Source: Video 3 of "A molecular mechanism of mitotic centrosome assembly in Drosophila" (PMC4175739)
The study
The authors use live imaging, photobleaching (FRAP), antibody injection and mutants in Drosophila to study how the pericentriolar material (PCM) is assembled around centrioles.

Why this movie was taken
To test candidate centriole proteins for a role in bringing DSpd-2 to centrosomes. Living syncytial embryos express DSpd-2-GFP (green, marks centrosomes) and were injected with Texas Red-labelled antibodies (red) meant to inhibit one protein each. Four panels, left to right: A, anti-Asl embryo, a region far from the injection site with little antibody (internal control; only the green label is printed); B, anti-Asl; C, anti-DSas-4; D, anti-D-PLP, the last three close to the injection site with much antibody. Individual centrosomes were bleached at t = 0; the frames shown do not mark which. Spinning disk confocal, maximum intensity projections. The clock, top right of D, runs from -10 s to 130 s over 15 frames (about 10 s apart if evenly spaced). No scale bar.

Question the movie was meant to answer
How does DSpd-2-GFP fluorescence at bleached centrosomes change over time after bleaching, and does this differ between the four panels?

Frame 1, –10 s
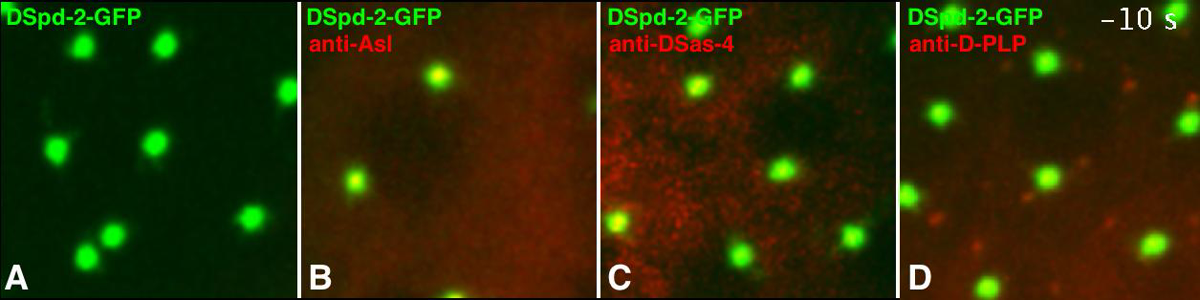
Centrosomes in these syncytial fly embryos sit beside nuclei that share one cytoplasm, so each can draw DSpd-2 from a common pool. At its core a centriole organises the pericentriolar material (PCM), which nucleates microtubules. Related work indicates that DSpd-2 joins the PCM close to the mother centriole, spreads outward and is replaced from the cytoplasm, helping to build a scaffold with Cnn. Asl, DSas-4 and D-PLP are centriole-associated proteins, any of which might help recruit it. Bleaching destroys the GFP signal but should leave the protein in place, so returning fluorescence will report new, unbleached DSpd-2 arriving; an antibody that blocks a needed recruiter should slow that return.

Before bleaching, all four embryos hold centrosomes well loaded with DSpd-2-GFP, seen as compact, bright bodies. The antibodies therefore have not stripped off existing PCM, though this says nothing yet about whether new DSpd-2 can still be added. Antibody fills the cytoplasm near the injection sites and overlaps the centrosomes, most clearly at their centres with anti-Asl, as expected if it binds its centriolar target. The dim, rounded areas beside centrosomes with anti-Asl and anti-DSas-4 are probably nuclei excluding antibody. The scattered anti-D-PLP spots lacking DSpd-2 may be antibody aggregates or bound D-PLP away from centrosomes.

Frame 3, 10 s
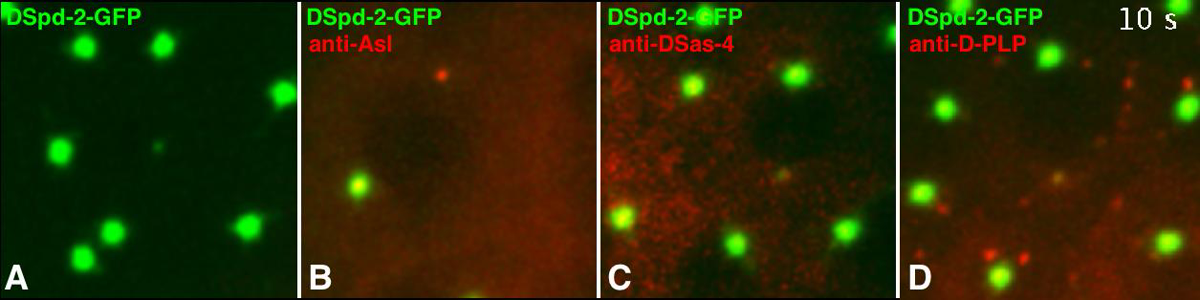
Bleached centrosomes have begun taking up fresh DSpd-2 from the shared cytoplasm in three of the four embryos. One centrosome per embryo lost essentially all its GFP signal at 0 s while its neighbours stayed bright, so the loss is local bleaching rather than PCM disassembly. By 10 s, a faint DSpd-2-GFP spot has returned in the anti-Asl embryo far from the injection site, and with anti-DSas-4 and anti-D-PLP. Each spot is much smaller than the original PCM, which fits DSpd-2 entering near the centriole before spreading outward, though such weak signal cannot yet show where within the PCM it enters.

Close to the anti-Asl injection, the bleached centrosome shows only a compact antibody spot and no clear DSpd-2-GFP. The antibody-bound centriole is therefore probably still there, but new DSpd-2 is not detectably joining it. Blocked Asl could explain this, but with one centrosome at 10 s, a short delay remains possible.

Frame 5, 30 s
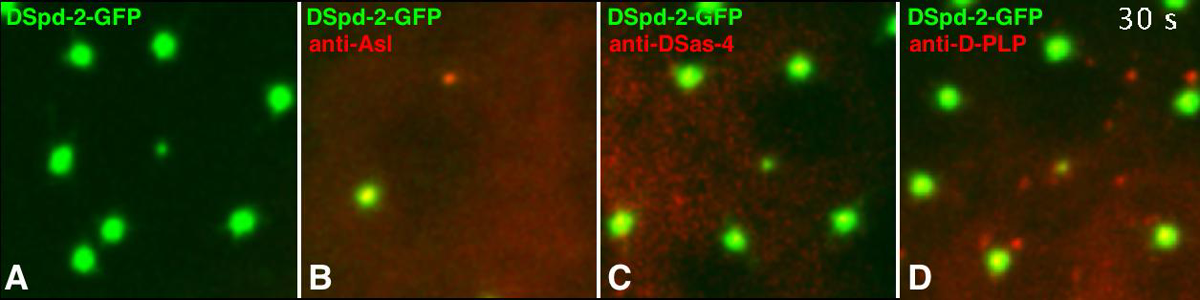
Centrosomes in the far anti-Asl, anti-DSas-4 and anti-D-PLP embryos keep adding DSpd-2 from the cytoplasm: over these 20 s the GFP at each bleached centrosome more than doubles, at nearly the same pace in all three, and with anti-DSas-4 it now stands out over the antibody signal. The new DSpd-2 hardly widens as it brightens, as expected if molecules bind near the centriole and have had little time to move outward. Recruitment therefore continues despite antibody against DSas-4 or D-PLP, with no large slowing in these single centrosomes.

Near the anti-Asl injection, antibody still dominates the bleached centrosome, but a trace of DSpd-2-GFP has now appeared, slightly more than bleed-through from the antibody would give and only about a fifth of the return in the far anti-Asl embryo. Uptake is therefore strongly reduced rather than absent, and the case for a mere short delay weakens. The unbleached centrosome in that embryo stays bright, with at most a slight drop that display saturation could partly hide; if its recruitment is also blocked, DSpd-2 already in the PCM must leave slowly compared with 30 s.

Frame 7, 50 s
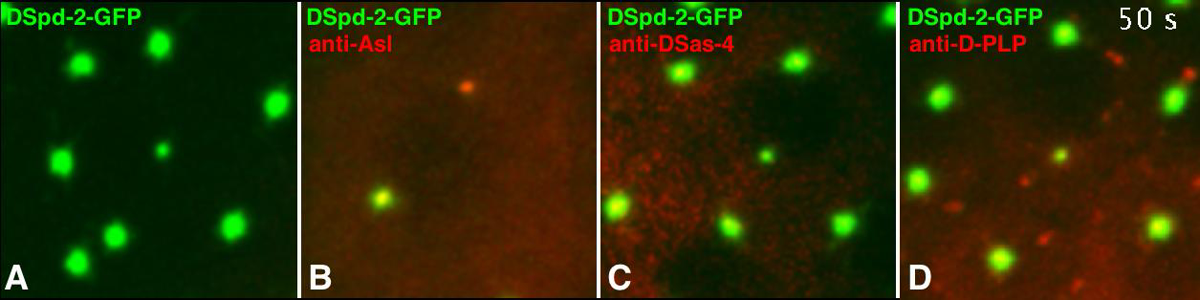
Near the anti-Asl injection, the unbleached centrosome is starting to lose DSpd-2: its GFP-rich zone narrows and the total falls by roughly an eighth over these 20 s, while unbleached centrosomes in the other embryos do not dim together. Because its antibody core stays bright, a simple move out of focus is unlikely, and loss of old DSpd-2 without full replacement fits better. The bleached centrosome there remains a compact antibody spot whose trace of DSpd-2 has not grown since 30 s. It shifts together with its unbleached partner across the dim, probable nucleus, supporting a centriole that persists but barely recruits DSpd-2. Continued failure at 50 s makes a short delay less likely and favours a block involving Asl.

Centrosomes far from the anti-Asl injection and those exposed to anti-DSas-4 or anti-D-PLP are still loading DSpd-2 from the cytoplasm. Their bleached spots have gained half or more again since 30 s, and with anti-D-PLP the GFP now clearly exceeds the antibody signal. All three remain much smaller than neighbouring PCM, so the new DSpd-2 is still concentrated at the centre, consistent with outward movement being slower than binding.

Several anti-D-PLP spots change position relative to centrosomes within 10 s, so they are probably mobile particles or aggregates rather than anchored centrioles.

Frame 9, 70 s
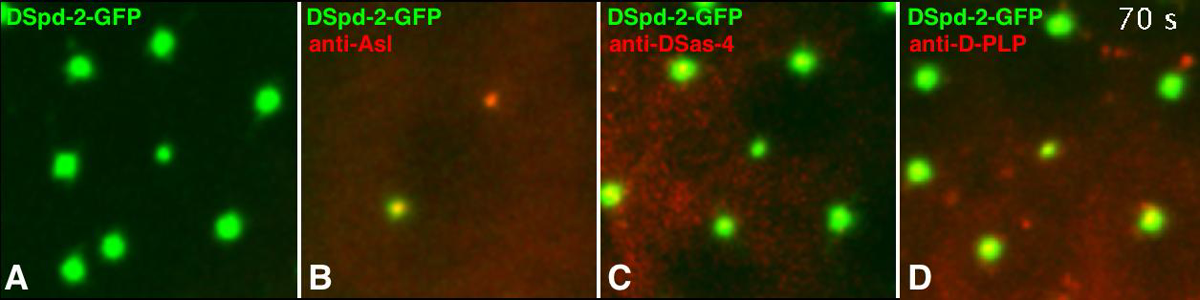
Near the anti-Asl injection, the unbleached centrosome goes on losing DSpd-2 without fully replacing it, now faster. Its GFP falls by about a quarter over these 20 s and its GFP-rich zone shrinks, leaving a larger share of antibody signal at its core. This is what a recruitment block predicts: DSpd-2 already in the PCM keeps leaving while little new protein arrives. Imaging-induced fading is a poor explanation, since most unbleached centrosomes in the other embryos hold steady, though their saturated display would mask small losses. The bleached partner still carries only the same trace of GFP on its antibody spot, so its centriole remains but hardly recruits DSpd-2.

Bleached centrosomes in the far anti-Asl, anti-DSas-4 and anti-D-PLP embryos gain another quarter to a half, most with anti-D-PLP. All three spots are also beginning to widen, as expected if earlier-bound DSpd-2 is now moving outward, but they are still far smaller than neighbouring PCM. The contrast with the far anti-Asl embryo links the defect to high local antibody.

With anti-DSas-4, one unbleached centrosome beside a second nucleus has become narrower and somewhat dimmer than its neighbours, so recruitment may be weakened at some centrosomes in this embryo too.

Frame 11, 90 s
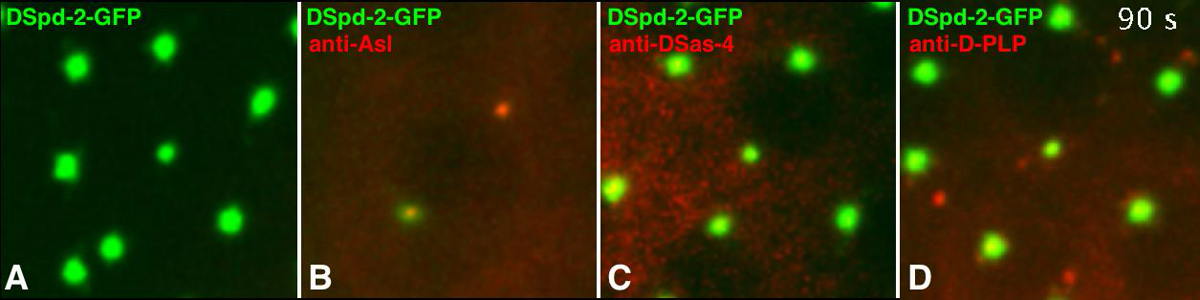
Near the anti-Asl injection, the unbleached centrosome keeps losing DSpd-2 faster than it replaces it. Its GFP dims by a further third over these 20 s and becomes a weak, slightly elongated haze around the antibody-marked core. The antibody signal at that core also dips at 90 s, so part of the drop may come from the centrosome moving or leaving focus; the steady earlier decline cannot be explained that way. The remaining DSpd-2 is still densest at the core and fades gradually outward, so there is no sign that the PCM is hollowing from the inside, although the light microscope could not resolve a small gap. The bleached partner is still essentially an antibody spot with an unchanging trace of GFP at 90 s, so a simple delay is now unlikely.

The other three bleached centrosomes continue to gain DSpd-2, most of all in the far anti-Asl embryo, where the total rises by about a quarter. All three spots widen as they brighten, as expected if new protein keeps entering while earlier arrivals spread outward. Most of their unbleached neighbours stay bright, which suggests that loss and replacement remain roughly balanced there. The narrowed centrosome beside the second nucleus in the anti-DSas-4 embryo has not regained its DSpd-2.

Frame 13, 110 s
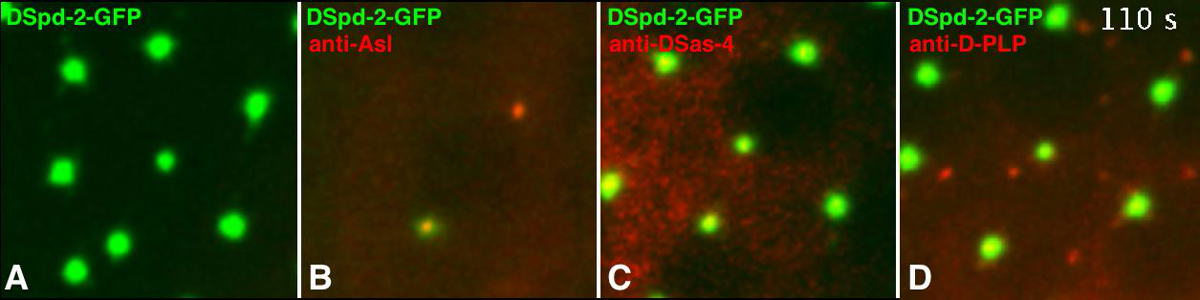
Bleached centrosomes in the far anti-Asl, anti-DSas-4 and anti-D-PLP embryos are still loading DSpd-2, though more slowly: each gains roughly a tenth to a fifth over these 20 s. Their spots remain smaller than most neighbouring PCM, so new protein has not yet filled the outer PCM, as expected if spreading is slow.

Near the anti-Asl injection, the bleached centrosome remains an antibody-marked spot with no more than its early trace of DSpd-2-GFP, even at 110 s. It drifts along with its unbleached partner, whose weak DSpd-2 haze does not dim further. The partner's antibody core has brightened again and the haze looks rounder, so movement or focus probably exaggerated the dip at 90 s. Its loss of DSpd-2 has nevertheless slowed, perhaps because what remains is held more stably in the PCM or a little recruitment escapes the block.

With anti-DSas-4, the centrosome beside the second nucleus shrinks again while antibody at its core brightens, so it is probably losing DSpd-2 rather than leaving focus. A centrosome in denser antibody nearby stays bright, so antibody dose alone does not explain this.

One unbleached centrosome far from the anti-Asl injection carries a short DSpd-2 tail, possibly PCM being drawn outward or shed along microtubules; fainter projections occur on other centrosomes.

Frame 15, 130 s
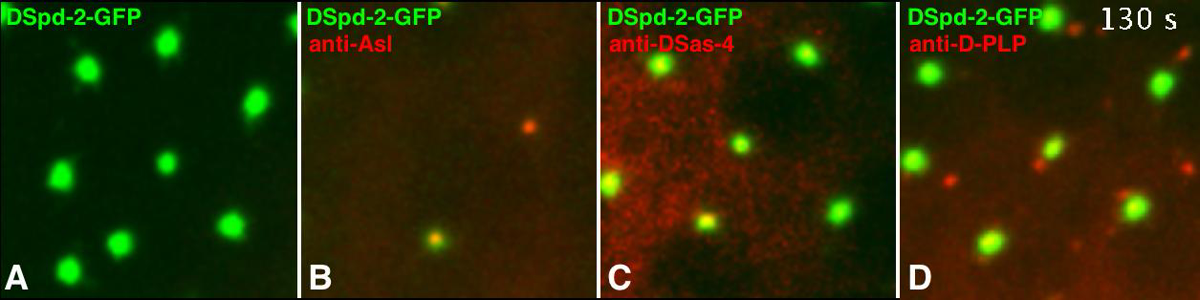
DSpd-2 is still arriving at the bleached centrosomes far from the anti-Asl injection and near anti-DSas-4 and anti-D-PLP: each gains about a tenth or more over these 20 s and widens. They remain smaller than most neighbouring PCM, so replacement is incomplete after two minutes. Near the anti-Asl injection, the bleached centriole still shows little but antibody, its GFP trace no larger than at 30 s. Its partner's DSpd-2 haze is slightly brighter than at 110 s, as is its antibody core, so loss has stopped for now, but the haze holds only about half its starting signal.

With anti-DSas-4, the unbleached centrosome beside the second nucleus is now about as small as the bleached one and rich in antibody. A partial effect of anti-DSas-4 at some centrosomes is therefore possible, although most neighbours in that embryo hold their DSpd-2.

With anti-D-PLP, an antibody-marked particle approaches the bleached centrosome and lies against it at 120 and 130 s, perhaps carried along microtubules. That centrosome looks elongated at 130 s, as does one neighbour, so motion during imaging may explain it.

Overall, the movie supports Asl as important for DSpd-2 recruitment, as later work also holds (PMC4631861), although antibody bulk at the centriole could also obstruct binding. Recovery with anti-DSas-4 and anti-D-PLP argues against a similar block but does not exclude a role, since these antibodies may not inhibit their targets fully.

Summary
Each centriole organises PCM containing DSpd-2 that exchanges with a shared cytoplasmic pool. All centrosomes are well loaded at –10 s. After one centrosome per embryo is bleached at 0 s, new DSpd-2 is visible by 10 s at those in the far anti-Asl, anti-DSas-4 and anti-D-PLP embryos. These spots brighten fastest up to about 70 s, begin to widen from about 50 s, and are still gaining more slowly at 130 s, when they remain smaller than most neighbouring PCM. Such growth fits binding near the centriole followed by outward movement: single Spd-2 molecules bind on average about 0.35 µm from the mother centriole and leave at about 0.76 µm (PMC11804907).

Close to the anti-Asl injection, the bleached centriole gains only a trace of DSpd-2 by 30 s and no more afterwards. Its unbleached partner starts to lose DSpd-2 by 30–50 s, loses more than half by 90 s, then levels off at about half. Its antibody core persists. Existing DSpd-2 is probably leaving without being replaced, so Asl seems to be needed continuously to keep PCM supplied. Later work likewise treats Spd-2 recruitment as Asl-dependent (PMC4631861).

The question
DSpd-2-GFP returns partially and at closely similar rates at bleached centrosomes in the far anti-Asl, anti-DSas-4 and anti-D-PLP embryos: faint at 10 s, more than doubled by 30 s, and roughly 70–75% of the displayed starting signal at 130 s. This is an upper limit, because the starting signal is saturated. Near the anti-Asl injection, the return is only about 5%, best seen by comparing the four panels at 30, 90 and 130 s. The movie answers clearly that anti-Asl differs from the others. It answers only partly on rates: with one bleached centrosome per embryo, small effects of anti-DSas-4 or anti-D-PLP cannot be excluded. Nor can it separate loss of Asl function from antibody obstructing nearby sites.

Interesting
First, the unbleached centrosome near the anti-Asl injection loses DSpd-2 up to 90 s, then holds or slightly regains it. This could reflect a mobile and a more stable fraction; low confidence, because movement or focus probably deepened the dip at 90 s. What remains stays densest at the core, so emptying from the centre is not seen. Photoconverted DSpd-2 followed after anti-Asl injection, with super-resolution imaging, would test both.

Second, one unbleached centrosome with anti-DSas-4 loses about a quarter of its displayed DSpd-2 and narrows while antibody at its core increases. Since centriolar Sas-4 helps recruit Asl to maturing mother centrioles (PMC4631861), a partial indirect effect is possible, but a neighbour in denser antibody stays bright. Measuring many centrosomes against antibody load, with a control antibody, would help.

Third, two adjacent centrosomes in the far anti-Asl embryo move about 1.6 times further apart between –10 and 130 s. They may be a sister pair separating along a nuclear envelope; in these embryos centrosomes separate at the start of S-phase (PMC6733597). Projection hides depth. A nuclear envelope marker plus kinesin-5 or dynein inhibition would help.

Fourth, anti-D-PLP particles without obvious DSpd-2 change position, and one lies against the bleached centrosome at 120–130 s. They may be antibody aggregates or D-PLP moving on microtubules; PLP is enriched in the outer PCM (PMC4542290). Tagged D-PLP without antibody, control antibody, and colchicine would discriminate.

